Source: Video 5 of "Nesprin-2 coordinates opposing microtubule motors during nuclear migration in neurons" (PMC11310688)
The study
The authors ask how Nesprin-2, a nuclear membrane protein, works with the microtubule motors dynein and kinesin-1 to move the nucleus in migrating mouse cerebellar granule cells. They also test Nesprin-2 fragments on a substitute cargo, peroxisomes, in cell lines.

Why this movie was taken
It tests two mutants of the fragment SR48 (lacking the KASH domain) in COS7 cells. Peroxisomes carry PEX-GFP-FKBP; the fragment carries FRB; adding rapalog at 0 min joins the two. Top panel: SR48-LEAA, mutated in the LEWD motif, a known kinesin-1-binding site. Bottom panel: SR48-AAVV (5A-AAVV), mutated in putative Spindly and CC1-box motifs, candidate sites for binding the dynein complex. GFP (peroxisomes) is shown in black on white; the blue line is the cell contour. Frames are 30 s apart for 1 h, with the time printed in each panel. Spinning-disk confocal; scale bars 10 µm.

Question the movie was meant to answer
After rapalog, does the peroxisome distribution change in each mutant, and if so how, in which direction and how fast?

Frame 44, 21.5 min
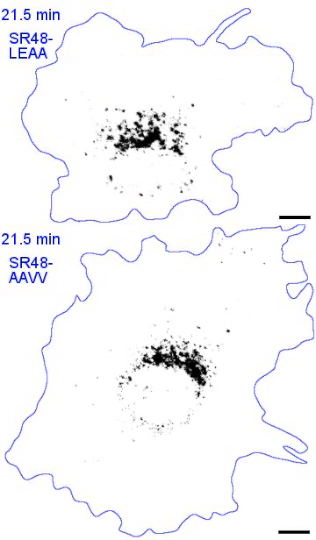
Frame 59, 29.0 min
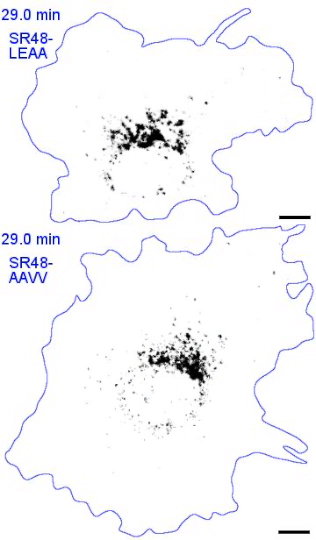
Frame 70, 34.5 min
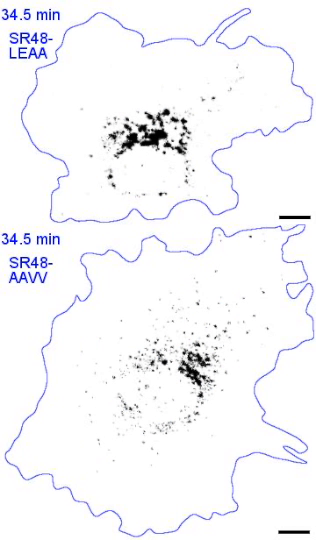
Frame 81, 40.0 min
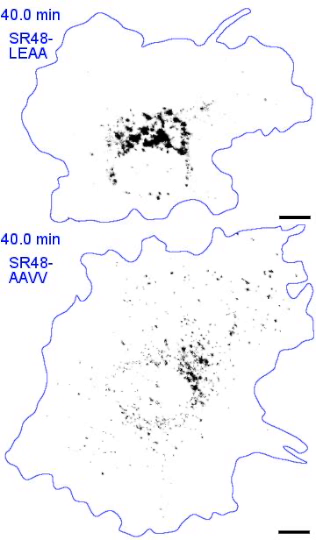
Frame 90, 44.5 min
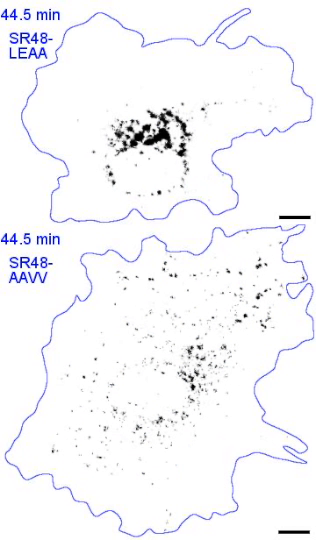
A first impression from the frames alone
Peroxisomes coarsen into clumps in both mutants, whether or not they are dispersed. Seen: in LEAA the core turns from fine grains plus loose singles into a few coarse blocks, clearly from about 30 min. In AAVV, far-out peroxisomes are also increasingly seen as larger clumps from about 44 min, although they have left the cluster. Inference: clumping in two cells with opposite transport outcomes suggests a shared cause that needs neither intact LEWD nor the AAVV-mutated motifs. SR48 self-association bridging neighbouring peroxisomes is one possibility. Stalling at track ends in AAVV and local dynein gathering in LEAA are alternative, separate causes. Rising displayed GFP signal in LEAA may exaggerate it.

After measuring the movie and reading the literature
Peroxisome clumping differs between the two mutant cells
In the one LEAA cell filmed, the stay-put pack of peroxisomes breaks into steady medium-sized blocks, while in the one AAVV cell peroxisomes far from the centre gather in mostly short-lived heaps like those made by kinesin alone, so a shared stickiness of the Nesprin-2 fragment is not needed, though it is not ruled out.

No FRB-alone or nocodazole movie exists, and each mutant is one cell, so the cause of the clumping is untested. What can be tested is whether the pixels call for one shared cause. They do not, but they do not exclude it.

In the LEAA cell (1 of 1), which keeps dynein binding without kinesin-1, peroxisomes stay beside the nucleus and their texture changes. The fine-grain share falls from 0.36 to 0.22 and medium blocks rise from 0.38 to 0.61, clearly from 20-25 min, and gain matching leaves this intact. It is not plain growth: the large starting mass breaks up. The core is steady, but was nearly as steady before the blocks appeared (5-min correlation 0.80 early, 0.85 late).

In the AAVV cell (1 of 1), which largely lost dynein binding, the largest object shrinks from 1058 to 56 px. Only a far-out subset clumps, from none at 30 min to 12 clumps with 60% of peripheral signal at 60 min, more than chance overlap gives. Of 136 clump tracks, the median lasts 0.5 min and 4 last 5 min or more, although one lasts 13.5 min; 86 of 125 endings keep the local signal, as dispersal in place would. Its core did not coarsen in the first 25 min, while LEAA's already did.

Kif5B without any SR48 (1 of 1 cell) clumps earlier and more strongly at the periphery, and BicD2 without SR48 (1 of 1) makes one mass. Kinesin or dynein recruitment alone therefore suffices for some clumping. Against my reading, wild-type SR48's leftover central cluster also coarsens when gain-matched, though not in raw values, and 7 of its 10 largest peripheral clumps last at least 5 min. A contribution from the fragment itself therefore remains possible.

My best account is two transport effects: kinesin delivers AAVV cargo to shared far-out sites, and weak dynein pulling packs LEAA cargo locally. The LEAA half is inferred from binding data and from slow, mostly minus-end LEAA runs (Fig. 5). BicD2 dimers can bind two Nesprin-2 fragments, so bridging is an open alternative.

The source paper shows these cells (Fig. S3E) and plots radial distribution, speed, run length and direction, but no clump size for the mutants. The nearest known work, MIRO1-driven peroxisome accumulations in COS-7 that need microtubules and move internally (PMC5888202), covers the peripheral heaps in kind. Only the LEAA blocks are left, in one cell and perhaps not specific to LEAA.

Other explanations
1. SR48 self-association bridging peroxisomes in both mutants (about 13%, raised after). For: 3 of 3 SR48 cells (LEAA, AAVV, wild type) clump in some form; wild-type SR48's leftover cluster coarsens when gain-matched and its large clumps are long-lived; PMC13001094 calls Nesprin-2's oligomeric state a matter of debate and cites F-actin-stimulated oligomerization. Against: 2 of 2 cells without SR48 (Kif5B, BicD2) also clump; AAVV heaps mostly break up within minutes; the AAVV core does not coarsen over 0-25 min after rapalog (weak, as its transport had not begun). Untested biochemically here.
2. BicD2-dimer bridging in LEAA (about 10%). For: a BicD2 dimer can bind one or two Nesprin-2 fragments; LEAA keeps and 5A-AAVV largely loses that complex. Wild-type SR48 also binds it, and its gain-matched coarsening means it no longer argues against this. No direct test.
3. Rising GFP or saturation as sole cause in LEAA (about 4%). For: +46% signal. Against: gain matching. It may darken blocks.
4. Rapalog, time or PEX3 overexpression, independent of SR48 (about 8%). No FRB-alone movie; wild-type SR48 cannot exclude it.
5. Chance overlap: rejected in AAVV; untestable in the dense LEAA core.

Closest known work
Nearest: PMC5888202 (passages opened): peroxisome-targeted MIRO1 in COS-7 gives peripheral accumulations, abolished by nocodazole, with peroxisomes moving inside; MIRO1 mutants give scattered accumulations. Same: adaptor-driven, dynamic clumps. Differs: constitutive MIRO1, not rapalog-recruited Nesprin-2. What is left as new: only the several perinuclear blocks with the LEAA fragment, in one cell.
PMC10916854 (passages opened): rapamycin-recruited BICD2N clusters peroxisomes, separate spots coalesce. Differs: one cluster at the organizing centre.
PMC9581516 (passages opened): FRB-kinesin dispersal of FKBP peroxisomes in COS-7, scored to the periphery; the passages do not measure clump size.
PMC13001094 (passages opened): one or two Nesprin-2 fragments per BicD2 dimer; oligomeric state debated; no organelle clumping.
PMC3296292 (abstract only): Nesprin-1 C-terminal spectrin repeats can self-associate.

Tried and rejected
Thresholded object size in LEAA: dominated by one connected mass and very variable (446-1299 px), replaced by gain-matched granulometry. Autocorrelation width fell 5.2 -> 3.7, then 4.3 px: break-up, not growth. First AAVV distance table contained about 108 static contour objects; redone. The constant 96-px object in LEAA's peripheral column of a check is probably the scale bar; column not used. Display gain as sole cause and chance overlap in AAVV rejected. My earlier statement that wild-type SR48 forms no such blocks was withdrawn after measuring it; that measure is unreliable once a cluster is depleted (gain matching multiplies faint signal, and Kif5B's medium share swings 0.33-0.66). The oligomerization paper cited by PMC13001094 was not found.

